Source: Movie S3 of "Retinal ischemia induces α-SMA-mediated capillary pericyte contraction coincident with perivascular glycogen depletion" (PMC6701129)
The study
The authors temporarily block the central retinal artery of mice and study pericytes, the cells that sit on the walls of small vessels, and blood flow in the retina before, during and after the blockage. For the in vivo imaging used here, a suture was tied around the artery to stop flow and then released (recanalisation).

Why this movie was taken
It shows a field of small retinal vessels in a living, anaesthetised NG2-DsRed mouse, 10 min after recanalisation, by adaptive optics scanning light ophthalmoscopy. Red is DsRed in pericytes, mainly their cell bodies; it is a sum of 1000 registered frames, overlaid on the flow channel. Green is pseudo-coloured motion contrast from moving red blood cells in near-infrared light; it reports flow, not the vessel wall. Single panel. Capture was at 25 frames per second; no clock is printed and playback speed is not stated. Eye movement was corrected by registration. Scale bar 10 µm.

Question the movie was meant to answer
What is the state of blood flow in the small vessels of this field after the artery is reopened?

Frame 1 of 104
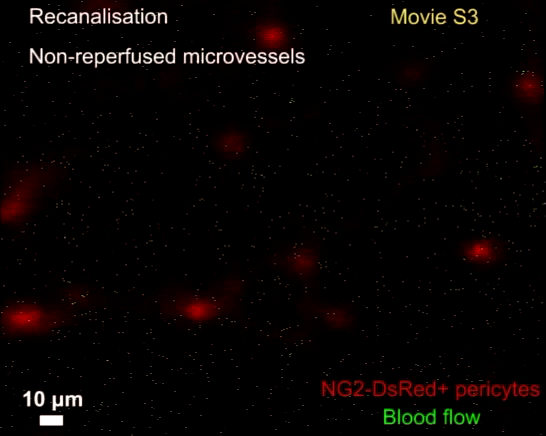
The retina's inner layers are fed by the central retinal artery, which branches into arterioles and then capillaries so narrow that red blood cells squeeze through in single file. Pericytes sit on these capillary walls, and in other work some have been shown to narrow or relax the vessel under them. When they lose energy, calcium can rise and hold them contracted, so a reopened artery need not mean reopened capillaries. This movie probes that gap, 10 min after the suture was released.

About ten NG2-DsRed pericyte cell bodies lie tens of micrometres apart, as expected for cells spaced along capillaries. One at the edge of the field stretches into a tapered streak, and another edge cell sends out a faint, straight DsRed extension about 30 µm long; both are probably processes following a vessel. Because the DsRed image is a sum of 1000 frames, it maps where pericytes are and cannot show them contracting during the movie.

Red cells trace no continuous vessel here. In the study's pre-blockage movie of a capillary field, any single image shows unbroken lines tens of micrometres long; here the motion-contrast signal is mostly isolated specks that look like detection noise. A few tight clumps stand out, one about 3 µm long just past the tip of that straight extension, but a clump is not a vessel. The frame therefore agrees with the printed label, non-reperfused. It does not show whether stalled cells, empty lumens or pericyte constriction would be responsible.

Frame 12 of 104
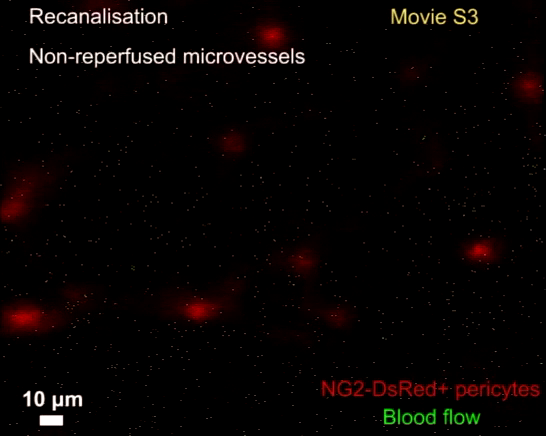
Red cells are still not streaming through this field. The motion-contrast specks are redrawn at random from one image to the next and never line up into a track joining pericytes, which strengthens the reading that they are noise. One exception is the clump past the tip of the edge pericyte's straight extension: it goes dark, then lights again within about 1 µm of its first place in frame 8.

The persistence weakens one alternative from the first note, a brief gap between passing cells. In healthy mouse retina, a capillary passes about 80 red cells per second on average (PMC10266089), typically at around a millimetre per second. Each image is shown at least twice, so these 12 frames hold six separate looks. If each look is one capture at 25 per second, they span only about a quarter of a second, yet some 20 cells would pass through an average capillary in that time. Playback and sampling are not stated, so that duration is uncertain, and a rare straggler could still be missed.

Plasma without red cells, or cells creeping too slowly to give contrast, would look the same. The pericyte map is unchanged, as a summed image must be, so it says nothing about whether these cells are holding the capillaries shut.

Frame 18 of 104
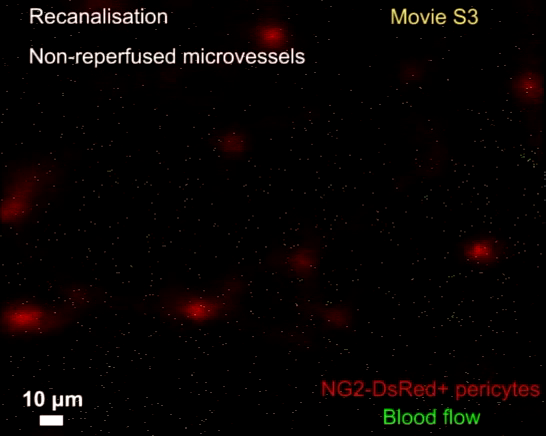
Red cells still do not stream through any capillary here, but motion recurs at one spot. The site just past the tip of the edge pericyte's straight extension lights again in frame 14, and in frame 18 it gains a short diagonal trail about 7 µm long. The trail is about the size of one red cell and reaches no further, so it could be a cell shifting in place or a vessel crossing the focal plane; it does not show through-flow. Image registration is weakest near the edge, so an artefact is also possible.

Elsewhere the silence spans the other pericytes in view, which probably sit on more than one capillary segment. One plugged capillary would be expected to spare its neighbours, because the retinal network is interconnected and blood can detour. Near field-wide loss therefore fits either a block or low pressure in a shared feeding vessel upstream, or many separate capillary blocks, from pericyte constriction or lodged blood cells. The movie cannot choose between these: it shows neither vessel walls nor the feeding arteriole, and the summed DsRed image cannot report contraction.

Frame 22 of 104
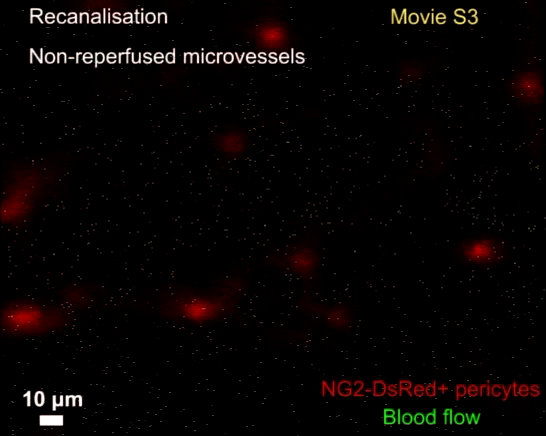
Red cells remain absent as a moving stream. A loose patch of motion-contrast specks appears beside one pericyte, but it was not there in the preceding frames and forms no file of cells, so it is probably noise. At the recurring site near the edge-of-field pericyte, the short trail of frame 18 is gone; a clump about 2 µm across remains in frame 20 and fades by frame 22. Signal that returns to one spot and shortens without travelling fits a trapped red cell rocking in place, but imperfect registration at the image edge could do the same, and neither would be forward flow.

That distinction matters for the tissue: a red cell that jiggles without advancing brings no fresh oxygen. If this stasis lasts, inner retinal neurons near these capillaries would probably stay short of oxygen although the artery is open. The movie measures neither oxygen nor neuronal health, and it still does not show what is holding flow back.

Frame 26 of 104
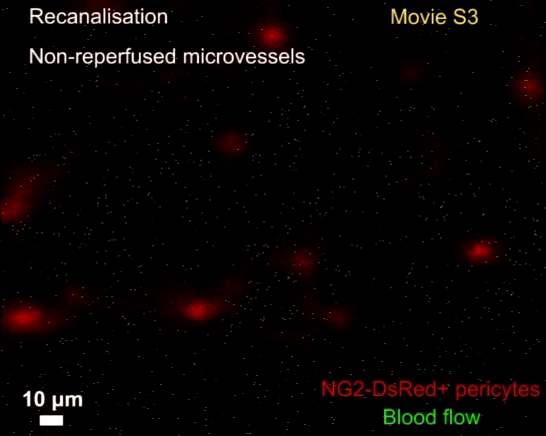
Red cells still do not stream through these capillaries, and the flow state has not visibly changed. The loose patch of motion-contrast specks beside one pericyte has dispersed without advancing, which supports the earlier reading of noise, and the recurring site near the field's edge has gone quiet. Between the central pericytes, faint DsRed extensions probably mark processes lying along a capillary, yet no file of specks follows them.

If each separate image is one capture, about half a second has now passed. Heart rate in mice under anaesthesia for this kind of imaging is about three to five beats per second (PMC6516827), so the field has probably been through one to three pressure pulses. No burst of red cells appears across the field, which makes it less likely that each beat pushes blood through briefly, although a short passage between images could be missed. Pressure pulses may be damped upstream or fail to overcome a local block; the movie does not distinguish these.

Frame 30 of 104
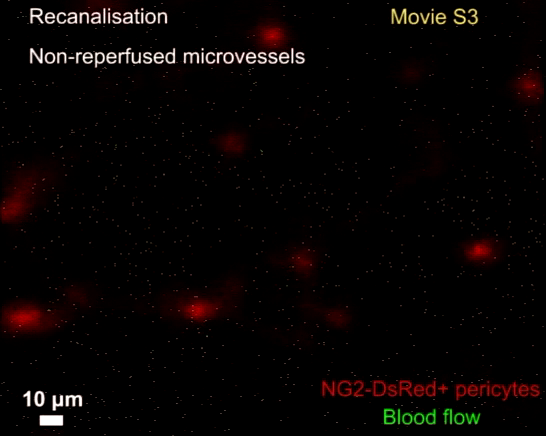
Red cells still do not stream through these capillaries, and the flow state has not visibly changed. The few motion-contrast specks that remained around the central pericyte have thinned out, while others now lie over its brighter neighbour. Neither set forms a file or advances along the faint DsRed processes, so they fit noise better than a red cell moving between the two.

In healthy brain, individual capillaries stall now and then, often when a leukocyte lodges, but only a small fraction are stalled at any moment. Silence across the field is hard to explain by such ordinary stalls, so a lasting effect of the blockage is more likely. This applies only to the layer in focus: mouse retinal capillaries lie in stacked layers, and adaptive optics has a shallow focus, so flow in another layer could go unseen.

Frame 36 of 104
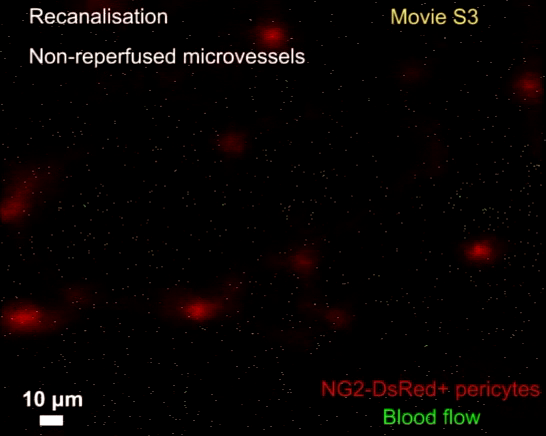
Red cells still do not stream through these capillaries. The specks over the brighter central pericyte have mostly gone without moving toward its neighbour, and a new loose group appears beside an isolated pericyte elsewhere; groups that form and scatter at unrelated places fit noise. The exception is again the site past the edge pericyte's straight extension, which brightens strongly in frame 34 as a clump about 3 µm across and is weaker in frame 36. It has now lit in at least six separate images with dark ones between, always within a few micrometres, so something there keeps flickering, but it has no onward route.

Complete loss of red-cell traffic need not mean that lumens have fully closed. A mouse red cell is about 6 µm across and must fold to enter a capillary of roughly 4 µm, so a modest further narrowing, or cells stiffened by lack of energy, could hold it back while some plasma still seeps past. That is a possible mechanism, not something seen here: motion contrast shows neither lumen width nor plasma, and the summed DsRed image cannot show a pericyte tightening.

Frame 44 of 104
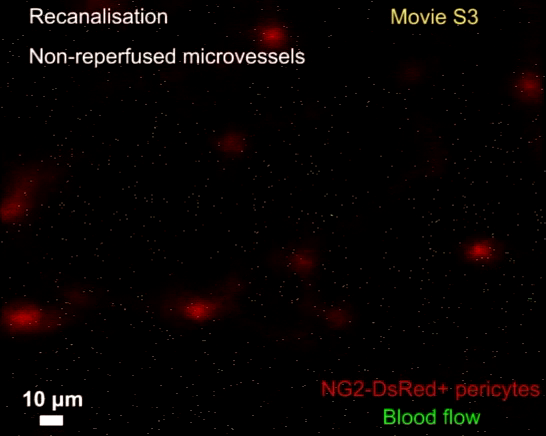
Red cells still do not stream through these capillaries, and the flow state has not visibly changed. The loose group of specks beside the isolated pericyte scatters within a few frames. The faint DsRed bridge between two neighbouring central pericytes, probably processes on a shared capillary, still carries no file of moving cells.

If each separate image is one capture, the frames so far cover only about a second, which limits what this steadiness means. In other preparations, capillary pericytes usually constrict or relax over many seconds to minutes, so a contracted pericyte would not be expected to release its vessel in this window. A dislodged blood cell, by contrast, could restore flow almost at once, and no such sudden opening is seen. Neither point identifies the cause: a firmly lodged cell, a held constriction or low upstream pressure would all stay silent this long. The movie supports stasis at this moment, not permanent failure.

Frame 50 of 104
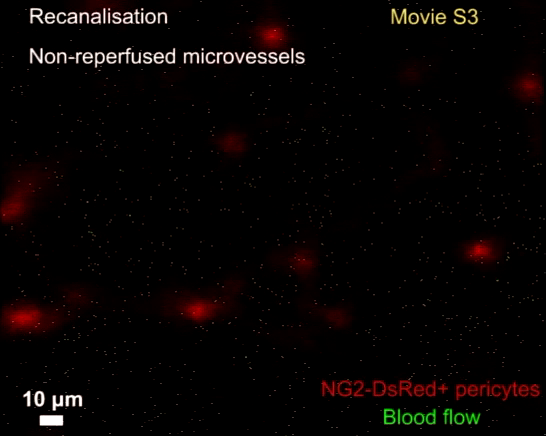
Red cells still do not stream through these capillaries, and the flow state has not visibly changed. The motion-contrast specks between the central and edge-of-field pericytes reshuffle every couple of frames without keeping a route.

Their size adds a further reason to read them as noise. Each speck is about 1 µm across by the scale bar, whereas a mouse red cell is about 6 µm wide and usually elongates inside a capillary. A passing cell should therefore light up a patch or streak several times larger, although thresholding could break its signal into fragments.

The pericytes still show DsRed at the same sites, but this summed signal says little about their health. In other ischaemia models, some pericytes die while contracted, which could hold a capillary narrow for long after flow is restored upstream. Whether that is happening here is a guess: the movie reports neither contraction nor cell death.

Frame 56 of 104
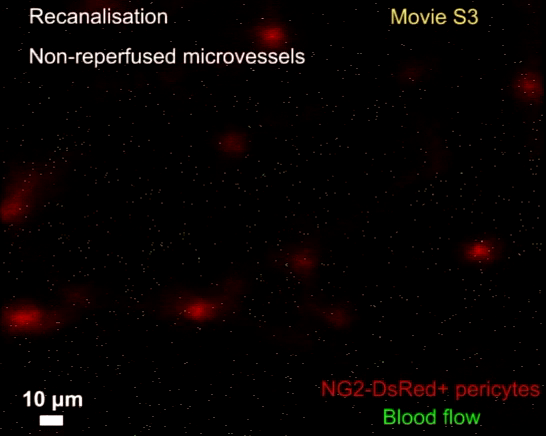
Red cells still do not stream through these capillaries, and the flow state has not visibly changed. The motion-contrast specks between the brighter central pericyte and its neighbours reshuffle without forming a file or following the faint DsRed processes, so they still fit noise.

If pericytes are responsible, the place of the block would matter. In other ischaemia work, capillaries tend to narrow near pericyte cell bodies, where the encircling processes are densest, and blood cells can lodge there (PMC11976724). This movie cannot test that pattern, because a halted red cell gives no motion contrast and vanishes just as an empty lumen does. The pericyte map therefore shows where such constrictions could occur, not where flow stops.

The field contains no flowing vessel to act as an internal control, but the same imaging does find weak flow elsewhere. In the study's movie of a partly reperfused field, thin broken columns of red cells hold their place throughout, with roughly 20 times as much clearly flow-tinted signal per image. Flow of that strength would have been seen here; how slow a red cell could be and still be detected remains unknown.

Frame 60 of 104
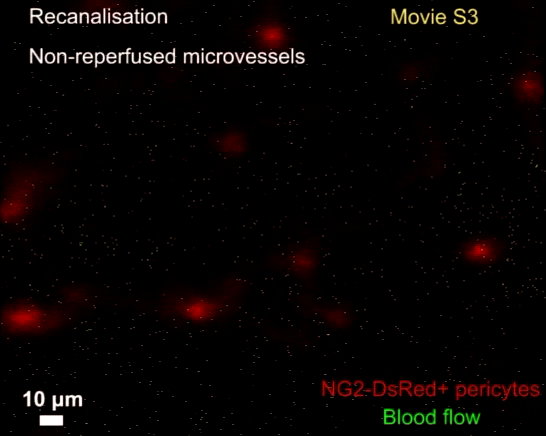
Red cells still do not stream through these capillaries. Motion-contrast specks become somewhat denser around the isolated pericyte, but they scatter over a patch tens of micrometres wide. A retinal capillary is only about 4 to 5 µm across, so flow resuming beneath that pericyte should produce a narrow line; the broad scatter fits noise better. The site past the edge pericyte's straight extension lights again in frames 58 and 60 after a quiet stretch, still without an onward path. On and off at one place is what a rocking cell or an occasional crossing might give, and also what edge misregistration might give.

The retina has a second supply, the choroid behind it, which normally feeds the photoreceptors. A block of the central retinal artery alone would be expected to spare it. Choroidal oxygen is nevertheless thought insufficient to sustain the inner neurons on room air (PMC5907384), so it probably cannot replace capillaries that carry no red cells. This movie shows neither choroidal flow nor oxygen, so how much the tissue is being protected remains a guess.

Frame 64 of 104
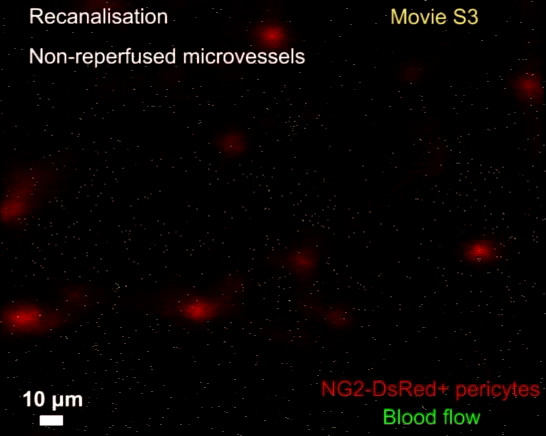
Red cells still do not stream through these capillaries, and the flow state has not visibly changed. A small knot of motion-contrast specks sits between the brighter central pericyte and its neighbour in one image, then disappears as another appears on that pericyte's far side, about 60 µm away. If successive images follow the capture rate, a single cell making that jump would move at about 1.5 mm/s, a plausible capillary speed. No trail links the two, however, and neither site lies on a track that other images repeat, so unrelated noise is more likely.

The first knot's apparent persistence over two frames is not evidence for a trapped, rocking red cell, because each image is simply shown twice. Only a spot that returns in separate images can carry that meaning, and the knot does not.

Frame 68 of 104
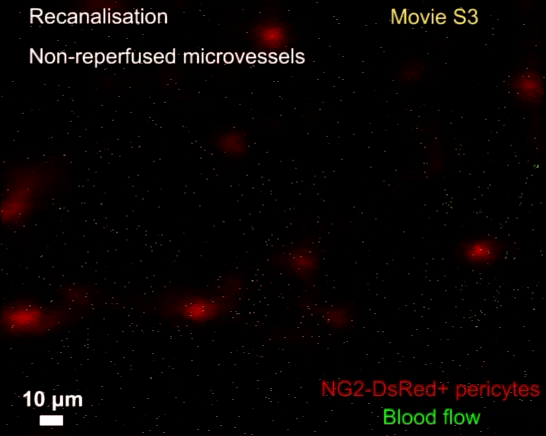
Red cells still do not stream through these capillaries. The motion-contrast specks between the central pericytes thin and reshuffle without forming a file. A compact clump, about 2.5 µm across, appears in frame 68 just beyond the faint DsRed process that runs from the pericyte at the field's edge. It was absent from the images just before, but it is the same site that lit in frames 1, 20, 34 and 60, and it is again bright. A process-bearing capillary could run there, so it may be a fragment of a red cell's signal. Repeated flicker without travel still does not show flow returning, and registration is least reliable there.

In many tissues, reopening an artery after a short blockage makes flow overshoot, because accumulated metabolites relax the resistance vessels. These capillaries show no such surge 10 min after release. Either an overshoot has already come and gone, or the driving pressure is not delivering red cells here; without earlier images, the movie cannot say which.

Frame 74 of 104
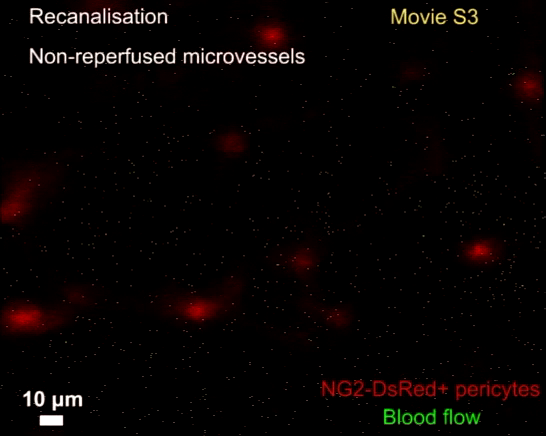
Red cells still do not stream through these capillaries, and the flow state has not visibly changed. The clump beyond the edge-of-field pericyte's process is gone by the next image and leaves no successor along that process. Nothing moves on from it, which argues against through-flow, although a spot that has flickered before may flicker again. Specks around the isolated pericyte thin and then thicken again on one side, but they stay broadly scattered and do not form a capillary-wide line.

The eye adds a constraint that most tissues lack: intraocular pressure pushes on its vessels from outside, so retinal flow depends on how far arterial pressure exceeds it. If the reopened artery still delivers weak pressure, for example through residual narrowing or spasm where the suture sat, little would remain to push red cells through narrow capillaries. The study's companion movies show small and large arterioles carrying red cells after release, which makes a complete upstream failure less likely, though those are other fields. Weak pressure remains a possible contributor alongside local plugging or pericyte constriction; the movie measures neither pressure nor the artery.

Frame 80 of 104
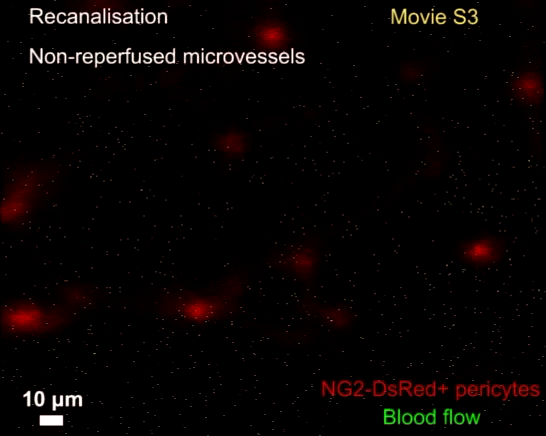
Red cells still do not stream through these capillaries, and the flow state has not visibly changed. Between the brighter central pericyte and the bright one at the field's edge, the motion-contrast specks redistribute without forming a file along the faint DsRed extensions. From each separate image to the next they are replaced across the whole area at once, with no more overlap than chance gives. Red cells in a capillary, even slow ones, would keep returning to the same narrow route, so this full replacement supports noise.

Pericytes are not the only wall cells that could obstruct a capillary. In other ischaemic tissues, energy-starved endothelial cells can swell into the lumen, and swollen glial endfeet may press on the vessel from outside. Either could add resistance here, but this is a guess, because neither cell type is labelled and the lumen cannot be seen.

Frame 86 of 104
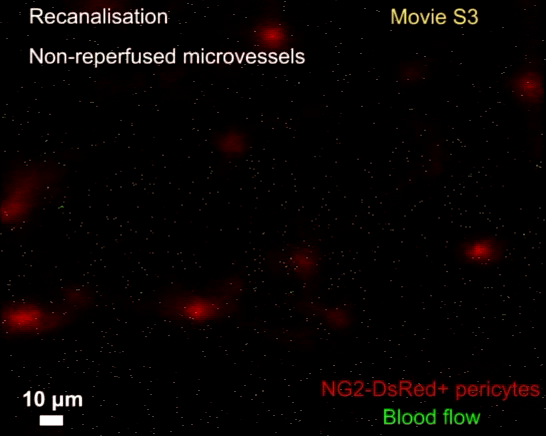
Red cells still do not stream through these capillaries, and the flow state has not visibly changed. A compact clump in the flow channel's pseudo-colour appears about 20 µm from the tapered pericyte at the field's edge. It is only about 2 µm across, with no trail leading to it, so it could be a fragment of a red cell's signal but does not establish a passage.

Most lone specks look pale rather than flow-tinted, but that does not place them in another channel: in the partly reperfused and arteriole movies, isolated specks are also mostly pale while clustered signal on vessels keeps its tint, probably because compression strips it from single points. What marks them as noise is that they are random from image to image, not their tint.

If blood has re-entered the retina elsewhere, it would favour routes of lower resistance, perhaps leaving this patch with too little pressure to dislodge stalled cells. That is a guess, since no neighbouring perfused vessel is in view.

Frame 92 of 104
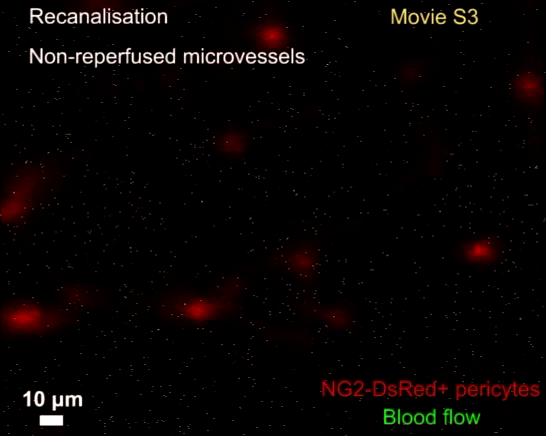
Red cells still do not stream through these capillaries, and the flow state has not visibly changed. The compact clump near the tapered edge-of-field pericyte is gone by the next frame examined. Other small groups with the flow channel's tint then appear at several sites, one about 40 µm away. A single cell could cover that distance at a plausible capillary speed, but the later groups follow no consistent direction or repeated route, so the clump gains no support as a passing cell.

The way the artery was closed narrows one explanation. A suture squeezes the vessel from outside, so there was no embolus to break up and shower fragments into the capillaries, as can happen when a clot is removed in patients. Platelets and fibrin could still have formed small clots in the stagnant blood or at the tied segment. That remains a guess alongside constriction, trapped cells and low pressure, because the movie labels no clot component.

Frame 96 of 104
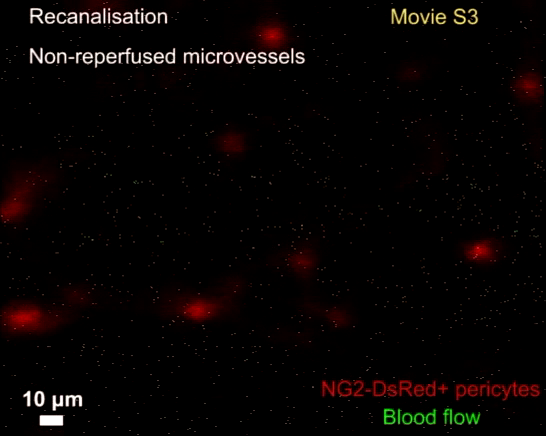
Red cells still do not stream through these capillaries, and the flow state has not visibly changed. Most of the small flow-tinted groups of frame 92 have gone, but one, in the open tissue between the tapered and the nearest isolated pericyte, returns in frame 96 within about 2 µm of its place after fading in the image between. It does not advance. A trapped cell shifting in place could do that, but with several groups appearing in every few images, so could chance. The summed DsRed map is steady, so it gives no sign of pericytes moving and could not be expected to.

Reopening the artery can itself add to the problem. In brain ischaemia models, returning oxygen drives a burst of superoxide, which combines with nitric oxide to form peroxynitrite; this removes a relaxing signal and can keep pericytes contracted. That could contribute here only if some oxygen reaches these cells, by plasma seepage or diffusion from perfused vessels or the choroid. It remains a guess, since the movie reports neither oxidants nor pericyte tone.

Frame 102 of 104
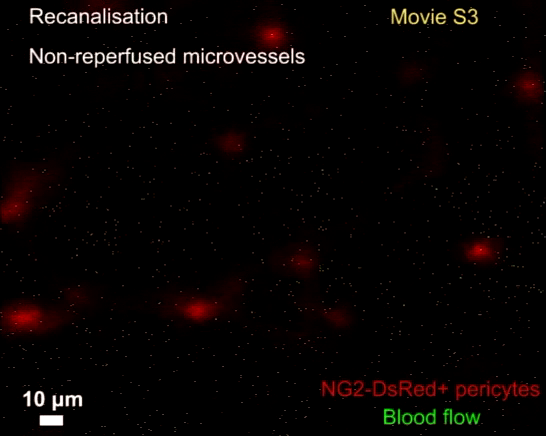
Red cells still do not stream through these capillaries as the movie nears its end, and the flow state has not visibly changed. The small flow-tinted group in the open tissue near the tapered pericyte returns in frame 98, again within about 2 µm of its place in frame 96, then is gone without advancing. These are separate images, not repeats of one. A trapped cell rocking in place could do that, but so could chance noise, and neither would be forward flow.

Taken together, the frames support capillaries without detectable red-cell transit in this focal plane 10 min after release, so reopening the artery has not restored visible flow here. They do not show why. Sustained pericyte constriction, lodged cells and weak upstream pressure all remain possible, and would call for different remedies: relaxing the pericytes, freeing the cells or raising driving pressure. Telling them apart would need lumen width, a plasma tracer and the feeding arteriole, ideally compared with this field before the blockage.

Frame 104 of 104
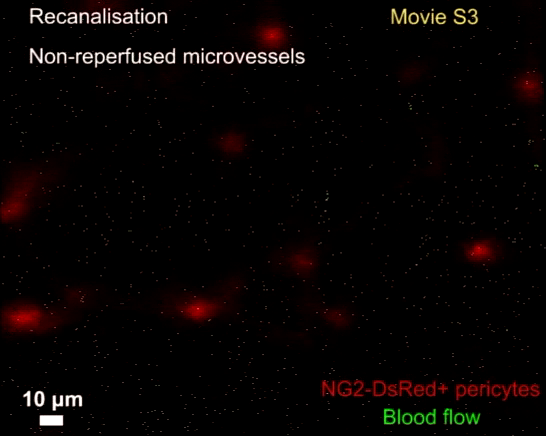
Red cells still do not stream through these capillaries when the movie ends. The recurring site past the tip of the edge pericyte's straight DsRed extension, about 35 µm from its cell body, lights once more in frame 104 as a clump about 2 µm across. It has now lit clearly in about ten separate images, from frame 1 to this one, more often than any other spot in the field. That is hard to put down to random specks. A cell rocking in a blocked capillary, rare crossings or a vessel dipping through the focal plane could each do it. So could a registration artefact, since small fixed specks also lie off the vessels in a companion arteriole movie. It joins no route, so it is not restored flow.

How long this stasis lasts matters more than its presence at 10 min. Tolerance estimates differ: monkey experiments suggested 90 min or more, but a critical review argues for 12 to 15 min when the block is complete (PMC5907384). In a mouse model, ganglion cells survived 30 min of retinal artery blockage but were lost after 60 min (PMC11464005). If capillaries stay without red cells after release, inner neurons probably keep using up that margin despite an open artery. This short movie cannot show whether flow later recovers, or what is blocking it.

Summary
The central retinal artery feeds capillaries about as narrow as a red cell, with pericytes on their walls. Opening the artery restores tissue supply only if red cells can pass through these capillaries. Here, 10 min after the suture was released, about ten NG2-DsRed pericytes keep their positions, and no red-cell stream appears among them from frame 1 to frame 104. Each image is shown at least twice, so the movie holds 52 separate looks, about 2 s if each is one capture at 25 per second. Scattered specks are redrawn at random from image to image, as noise would be. One small site at the field's edge flickers repeatedly (for example frames 1, 18, 34, 68 and 104) without forming a path. The DsRed image is a sum of 1000 frames, so it cannot show pericytes contracting. Sustained constriction, lodged cells, swollen wall cells and weak upstream pressure all remain possible. If the stasis lasts, inner neurons would probably stay short of oxygen.

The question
The field shows no red-cell stream after the artery is reopened, which agrees with the printed "Non-reperfused" label. Frames 1, 30, 60, 80 and 104 all show pericytes without a continuous track between or beside them. The study's other movies show that this imaging finds flow when it is there: the pre-blockage capillaries and the reopened arterioles give over 200 times as much flow-tinted signal per image, and a partly reperfused field about 20 times as much. The movie answers the question partly. It clearly supports absence of visible through-flow in this plane during this short window. It cannot exclude plasma flow, very slow or rare cells, or flow in another layer. Nor does it show that these capillaries flowed before the blockage, how long the stasis lasts, or its cause.

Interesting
1. Flow-tinted clumps about 1 to 7 µm long recur in about 10 of 52 separate images at one edge site, about 35 µm from a pericyte and just past the tip of its faint DsRed extension. No other spot repeats as often, and no rhythm was found. A trapped, rocking cell, rare crossings or a vessel dipping through focus could do this; so could registration error. High confidence that it recurs, low in its cause. Test: recentre the site, record for minutes and add a plasma tracer.

2. Through-flow is missing around all the pericytes in view, not just one, while arterioles in companion movies carry red cells after release. This leans toward blocks at or near the capillaries, but those are other fields, so a local upstream cause remains possible. Moderate confidence in the pattern, low in the cause. Test: image this field's feeding arteriole and measure lumen width at and away from pericyte bodies, before and after release.

3. Faint DsRed links two central pericytes. It is probably processes on a shared capillary, but thin pericyte-to-pericyte nanotubes are known in mouse retina (PMC8851476). Low confidence. Test: high-resolution imaging with vessel-wall labelling, then calcium imaging of both cells.

